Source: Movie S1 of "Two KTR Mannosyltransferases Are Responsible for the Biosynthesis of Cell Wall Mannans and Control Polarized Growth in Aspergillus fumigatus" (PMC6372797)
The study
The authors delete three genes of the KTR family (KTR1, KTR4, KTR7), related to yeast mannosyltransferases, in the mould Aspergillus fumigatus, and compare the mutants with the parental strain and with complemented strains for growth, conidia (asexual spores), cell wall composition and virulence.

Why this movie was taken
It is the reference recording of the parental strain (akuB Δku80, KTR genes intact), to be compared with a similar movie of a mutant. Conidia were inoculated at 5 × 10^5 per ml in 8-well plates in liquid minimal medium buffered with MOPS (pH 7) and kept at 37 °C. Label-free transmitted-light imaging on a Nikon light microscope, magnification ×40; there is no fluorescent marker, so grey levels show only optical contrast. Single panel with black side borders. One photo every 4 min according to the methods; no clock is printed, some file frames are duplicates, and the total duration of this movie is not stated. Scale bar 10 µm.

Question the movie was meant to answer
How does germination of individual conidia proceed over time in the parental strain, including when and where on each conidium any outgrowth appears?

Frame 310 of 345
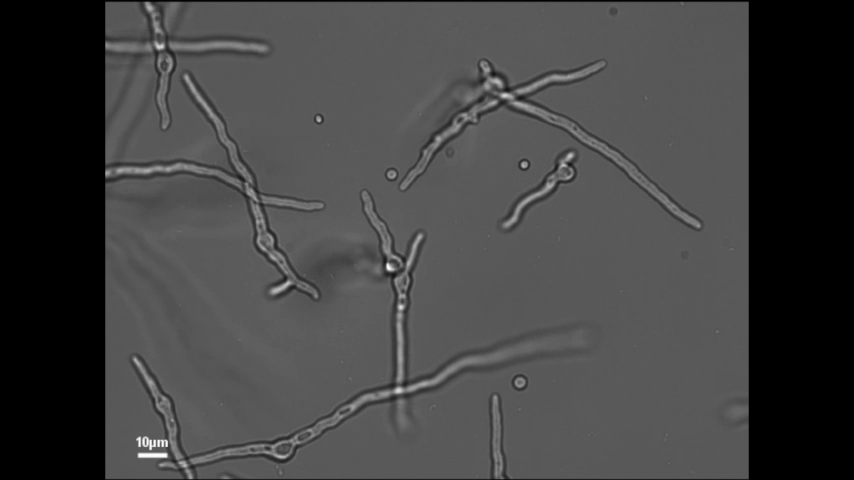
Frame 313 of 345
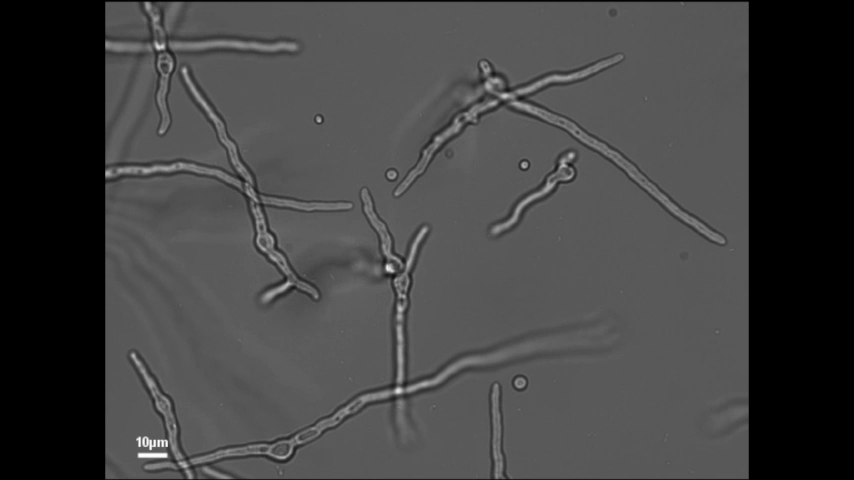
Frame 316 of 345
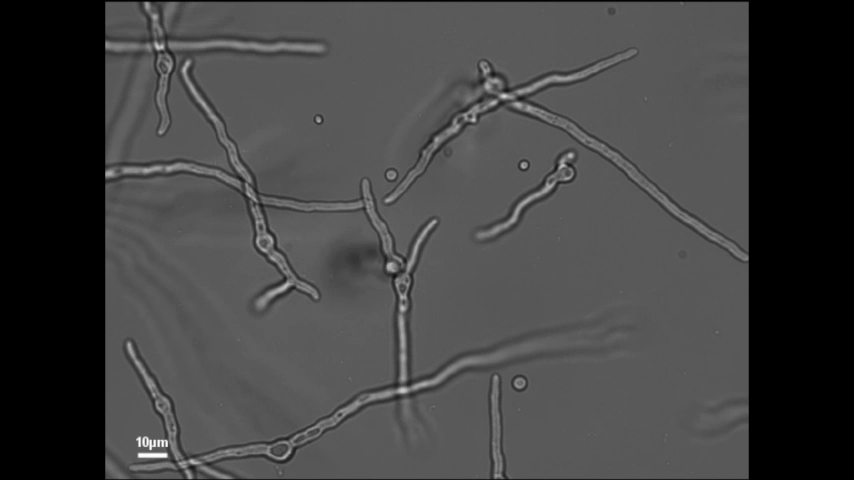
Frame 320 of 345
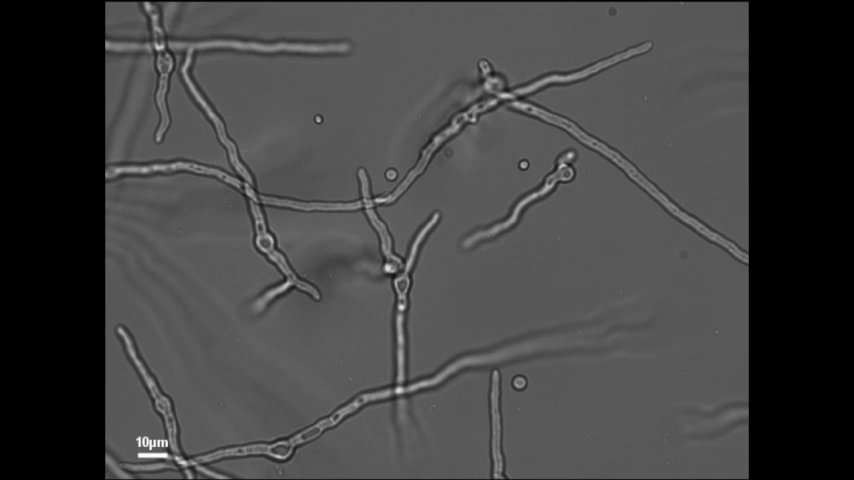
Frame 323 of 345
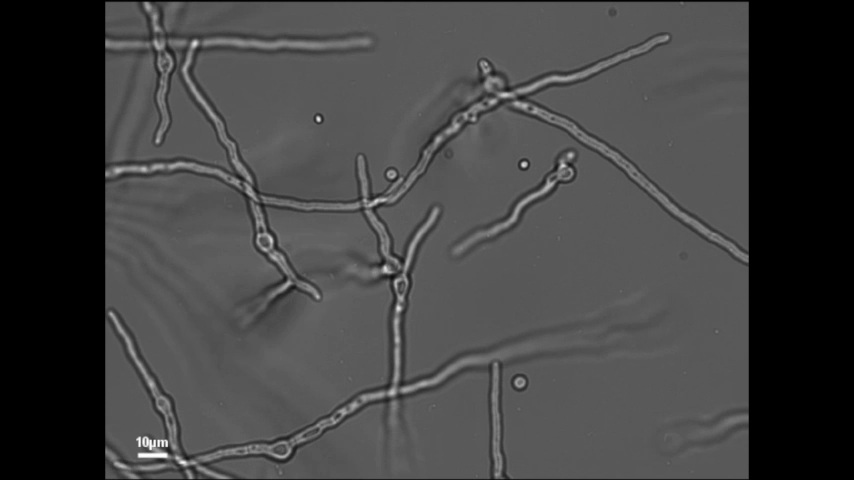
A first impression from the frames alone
A hypha deflected along a neighbour may return to its original heading when it comes free. Seen: the lower left-edge hypha grows nearly straight across the field and crosses the lower pair's upward tube. It then meets the upper pair's third tube almost end to end, and a spur follows that tube's oblique flank. By 341-345 a free tip stands on the far side, running roughly parallel to the hypha's course before contact. Inference: if this is one tip, it followed a surface at about 45 degrees and then resumed its old direction. That would mean contact overrode the growth axis only temporarily. In other filamentous fungi, tips are known to recover a direction after obstacles. The notes record the free tip but not the match in heading. A new lateral branch from the third tube could look the same.

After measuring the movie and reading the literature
Deflected fungal tip roughly regains its heading
One growing Aspergillus fumigatus thread was pushed aside by two neighbouring threads in turn, slid along or across each, and both times came out within about 15 degrees of its earlier direction, as other fungi are known to do around obstacles.

Depth and cause cannot be tested here: there is no z-stack and no polarity marker. What can be settled is whether the free tip seen beyond the oblique tube at 341-345 is the original tip or a new side branch.

It is almost certainly the original tip. The left-edge hypha reaches the oblique tube at 318, turns up along its flank, and at 330-338 a bright tip spot travels over the shaft to the far edge, where the free tip then appears. A kymograph shows a nearly unbroken growth front and difference images place new growth at the moving spot. Growth slows from 13.8 to 9.2 and then 4.8 px per distinct frame, and recovers only to 8.5.

The heading is recovered, approximately. Along the flank it is -48.6 degrees; after release, +2.1. The last free window before contact gives +0.6, but the hypha was drifting upward, and the final frames give about -13, so the match is 1.5 to 16 degrees. The same hypha had been turned earlier from +8.1 to +27.7 at the first germling's tube and left at +8.1, a match that holds across windows. It began turning just before visible contact.

Counted over both movies, a sustained return followed 3 of 5 scored contacts, in 2 of 4 hyphae. The oblique tube's own tip emerged at 137.1 degrees against 139.8 but soon turned to 166. In the delta-ktr4 movie one tip left at 163.9 against 165.1, while another forked into arms at 161 and 130 against 141. These contacts were chosen for clarity; several others were unscorable or showed no clear turn.

The control weakens a contact-specific reading. Free hyphae mostly grow straight (median change 6.9 degrees, partial tracking), but one with no in-focus contact turned from -120 to -70 and came back to -111. The return may be general axis persistence.

The behaviour is known. Candida hyphae return to their trajectory after barriers, most within 20 degrees. In Neurospora the Spitzenkorper keeps direction at acute contacts and the tip splits at near-orthogonal ones; other species behave similarly in mazes. The passages and figures examined in the source paper do not mention it.

Verdict: the observation is confirmed and its cautious reading supported for this one tip; mechanism and generality are untested. What is left as new is only the species and the living neighbour as obstacle.

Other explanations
1. New lateral branch from U's wall. For: the exit is at a shaft crossing. Against: the bright spot travels over the shaft for several distinct frames up to the exit, with no halted tip left on the near side. About 0.05.
2. Coincidence, or exit angle set by the neighbour's shape. For: few events; entry heading uncertain by about 15 degrees; both exits make roughly 50-60 degrees with the shafts (by eye). Against: the two shafts tilt oppositely and L was turned in opposite senses, yet left at +8 and +2. About 0.2.
3. Wandering about a stable axis regardless of contact. For: the first germling's upward tube did this without in-focus contact. Against: the turns of L start at (or one to two frames before) the neighbours and its flank segment follows U. This differs from directional memory only in whether contact matters, and cannot be excluded.
4. Elastic recoil. For: shaft and focus shifts of a few px; the bent segment at the first tube shifted by about 2 px. Against: by eye the segment along U stays bent. My numerical recoil test at U was inconclusive because it jumped between L and U. About 0.05.
5. External chemical or flow cue. Not testable; hyphae grow in many directions. About 0.05.
6. Avoidance before touch. L starts turning at 295-296, before visible contact at 298, so the first deflection may not be purely mechanical.

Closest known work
NEAREST: PMC4371639 (opened, passages): Candida albicans hyphae 'reverted to their original growth trajectory as soon as possible' after an obstacle; approach versus exit angle measured (n = 52 wild type, most altered course by less than 20 degrees), lost in rsr1-delta. Same behaviour and measure; the 15 degree mismatch here falls inside their range. Differs: species and fabricated barriers.
PMC6613077 (opened, passages): Neurospora crassa; at acute contact the Spitzenkorper keeps the direction, near-orthogonal contact collapses it and the tip splits. Matches the returns and possibly the S2 fork; differs in species, labelling, inert walls.
PMC12109565 (opened, passages): directional memory in Pycnoporus, Neurospora, Armillaria; can be overridden by negative autotropism; mentions Aspergillus niger space searching in Figure SI1 (not seen).
PMC2728830 (opened, passages): review of hyphal orientation and mutual avoidance.
PMC12884456 (opened, passages): A. fumigatus microfluidics; only a flow passage was returned.
Not opened: PMC8092280, PMC11288418.
LEFT AS NEW: only the species and the living neighbour as obstacle.

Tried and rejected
Lateral branch: rejected by kymograph and difference images. First control tracking failed through misplaced seeds and was redone; the downward tube still failed. Recoil test at U: inconclusive. A match 'within 1.5 degrees' as the headline was dropped because the entry heading depends on the window. Contacts viewed but not scored: the lower pair's downward tube and the bottom-left tubes cross neighbours without a clear turn; L crosses the lower pair's upward tube at 315-318 with a small upward drift; the upper-left germling's lower tube meets L at 338-345, too late to follow, with a small bump on L's upper edge at 345; other S2 contacts in the right-hand cluster are blurred or unclear. The five scored contacts are thus a selected set, not a census. No claim is made that delta-ktr4 alters the behaviour.

